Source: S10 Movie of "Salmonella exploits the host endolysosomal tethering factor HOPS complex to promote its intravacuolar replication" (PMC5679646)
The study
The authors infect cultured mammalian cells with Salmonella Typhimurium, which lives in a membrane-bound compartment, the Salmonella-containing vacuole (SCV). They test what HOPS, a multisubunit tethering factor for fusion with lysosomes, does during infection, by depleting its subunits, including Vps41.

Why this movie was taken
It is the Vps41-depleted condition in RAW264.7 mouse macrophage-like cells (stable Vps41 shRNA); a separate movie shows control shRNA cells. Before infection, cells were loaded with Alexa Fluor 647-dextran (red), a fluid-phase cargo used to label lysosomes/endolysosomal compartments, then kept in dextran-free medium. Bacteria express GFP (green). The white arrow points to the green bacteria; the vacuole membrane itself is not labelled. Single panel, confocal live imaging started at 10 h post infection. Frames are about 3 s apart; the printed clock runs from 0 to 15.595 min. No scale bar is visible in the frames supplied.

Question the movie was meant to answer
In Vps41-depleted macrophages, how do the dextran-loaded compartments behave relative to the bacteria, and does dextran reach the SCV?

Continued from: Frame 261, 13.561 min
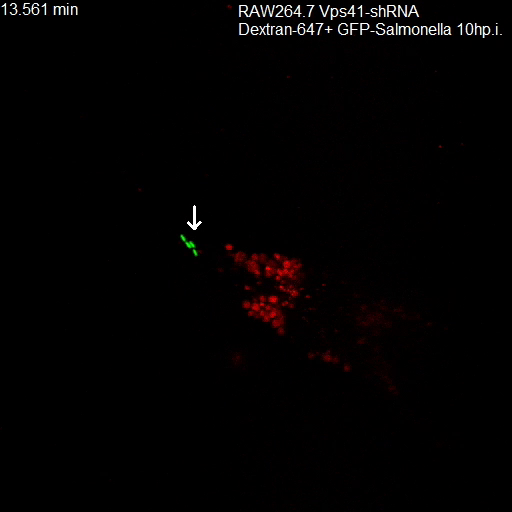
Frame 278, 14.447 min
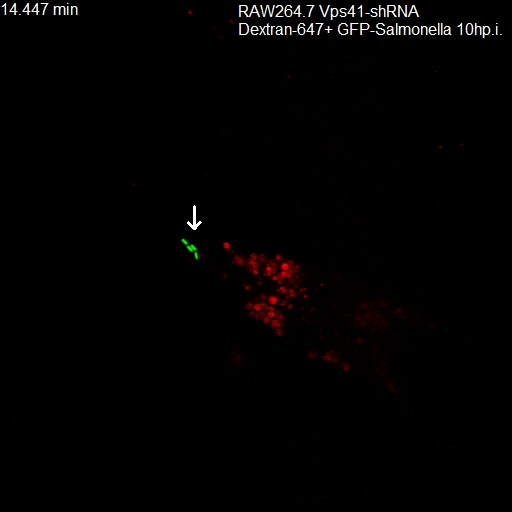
A small dextran carrier slides along the chain of Salmonella over these 53 seconds, from beside the outer rod to beside the distal half of the inner rod, and keeps its dextran throughout. It stays roughly a rod width from the bacteria on the side opposite the resident speck. Such movement fits transport along a microtubule that passes the vacuole, with the carrier passing by and not fusing.

The bacteria themselves stay almost still for about 35 seconds, then slip sideways and bow, mostly in the last 10 seconds. The inner rod's distal half ends steeper still while the outer rod's far half swings shallower, so both rods now bend at their waists, and the outer waist has deepened. Independent pivoting in both supports nearly complete divisions, with four short cells in one pliable vacuole or adjoining ones.

The strongly loaded lysosome creeps by a fraction of its diameter toward the bacteria, stretching away from its row, while the fainter endolysosome slips back. The isolated speck beyond the bacteria moves outward this time, opposite to their shift, so whole-edge retraction does not explain this interval; local cytoskeletal pulls are more likely.

The resident speck stays beside the inner rod's distal half as it swings, without spreading. Deeper in, one lysosome in each dense group stands out more, through overlap, focus or possibly fusion. Two dextran compartments thus lie close to the bacteria, and no SCV filling is detectable.

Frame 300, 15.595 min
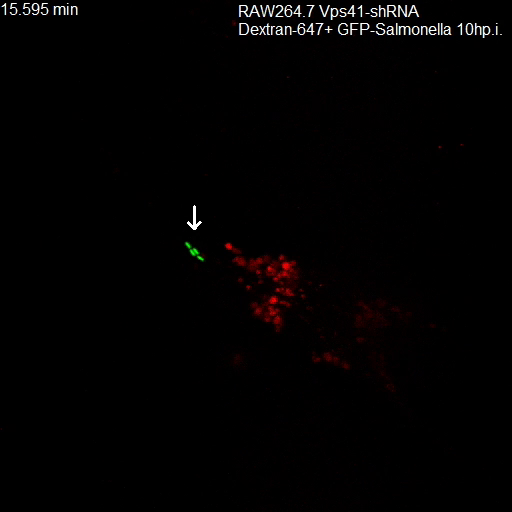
The chain of Salmonella straightens over these 69 seconds, the last of the movie. The inner rod's distal half stays steep for about 12 seconds, swings back to a shallow angle over the next 30 seconds or so, then holds there while the whole chain creeps toward the lysosomes by about a fifth of its length. Both waists are now similarly deep. Such free, reversible hinging supports nearly or fully divided cells in a pliable vacuole or adjoining ones.

The resident dextran speck moves with the chain, about as far and in much the same direction, and remains at the flank of the distal half. It is therefore still best explained as a compartment held at the SCV, and it does not spread. The travelling carrier clears the inner end of the chain, then stops just off it with its dextran intact. It has passed both rods without detectable delivery.

The strongly loaded lysosome edges slightly farther out, with a fainter body strung behind it, holds, then slips back in the last 12 seconds. The faint endolysosome is lost from view as it withdraws toward the cluster, and the lower group's flank fades, probably through repacking or focus.

Vps41-depleted lysosomes thus stayed mobile for 15.6 minutes, and small dextran compartments lay beside the bacteria without detectably filling the SCV. This is consistent with HOPS-dependent fusion, but one cell with an unlabelled vacuole membrane cannot prove that membranes touched and failed to fuse.

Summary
Macrophage lysosomes retain dextran taken up before infection and can pass it on only by fusing with another compartment. HOPS normally tethers the membranes, and SNAREs then fuse them. In this Vps41-depleted cell, dextran stays in many rounded, mobile compartments for 15.6 minutes, while the GFP-Salmonella stay beyond the front of the cluster.

Lysosomes mostly jostle and repack, with short directed shifts such as that of the front lysosome by 1.2 min, and a brief thin process from that lysosome around 9 to 9.9 min. A faint endolysosome comes close to the inner rod by 2.45 min and lingers across a narrow gap, which has widened by 10.95 min. One small dextran speck sits against the inner rod from the first frame and follows the bacteria through every reversal, outward by 1.77 and 10.95 min and partly back by 2.45 and 12.2 min. A second small carrier comes in from the cell's outer side, reaches the outer rod at about 13.1 min and slides past the whole chain by about 14.8 min. From about 13.5 min the rods bend at their waists, and they end as a chain of about four short segments.

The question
The movie answers this partly. Dextran compartments remain mobile and do reach the bacteria: one stays beside them throughout, and another passes along them within about a rod width. No dextran rim or filling develops, including in well-focused frames at 3.494, 9.910 and 15.595 min. In the matching control-shRNA movie, the bacterium lies along long dextran-filled tubules, and dextran marks about a third of the area bordering it, against about 4% here (one cell each, displayed brightness and scale not matched). Together these favour poor delivery after Vps41 loss over a simple lack of nearby lysosomes. The vacuole membrane is unlabelled, so close approach is not proven contact, and a little cargo inside the SCV cannot be excluded.

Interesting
1. The resident speck moves with the bacteria almost step for step, while the larger lysosomes nearby do not, and it neither grows nor spreads. It is probably a compartment held at the SCV but unable to fuse, though a small pocket of earlier delivery is possible. Its persistence and co-movement are sure; its location is not. Labelling the SCV membrane with LAMP1-GFP, using bacteria in another colour, and correlative electron microscopy would locate it.

2. Both rods have shallow waists from the start, and these deepen late, the inner by about 12 min and the outer after about 13.6 min, from roughly two thirds to 40% of the GFP signal alongside. With the late hinging, the bacteria are probably finishing division without obvious dextran delivery (moderate confidence, since focus and tilt also affect the dip). Membrane or FtsZ labelling, longer imaging and counts against control cells would test this.

3. The passing carrier suggests that transport to the SCV survives while fusion does not (moderate confidence, from one faint carrier). The bacteria's own small reversals could reflect competing kinesin and dynein pulls or cytoplasmic sway. Labelled microtubules, an SCV membrane marker and counts of contacts and their outcomes in control and depleted cells would separate fewer contacts from failed fusion.

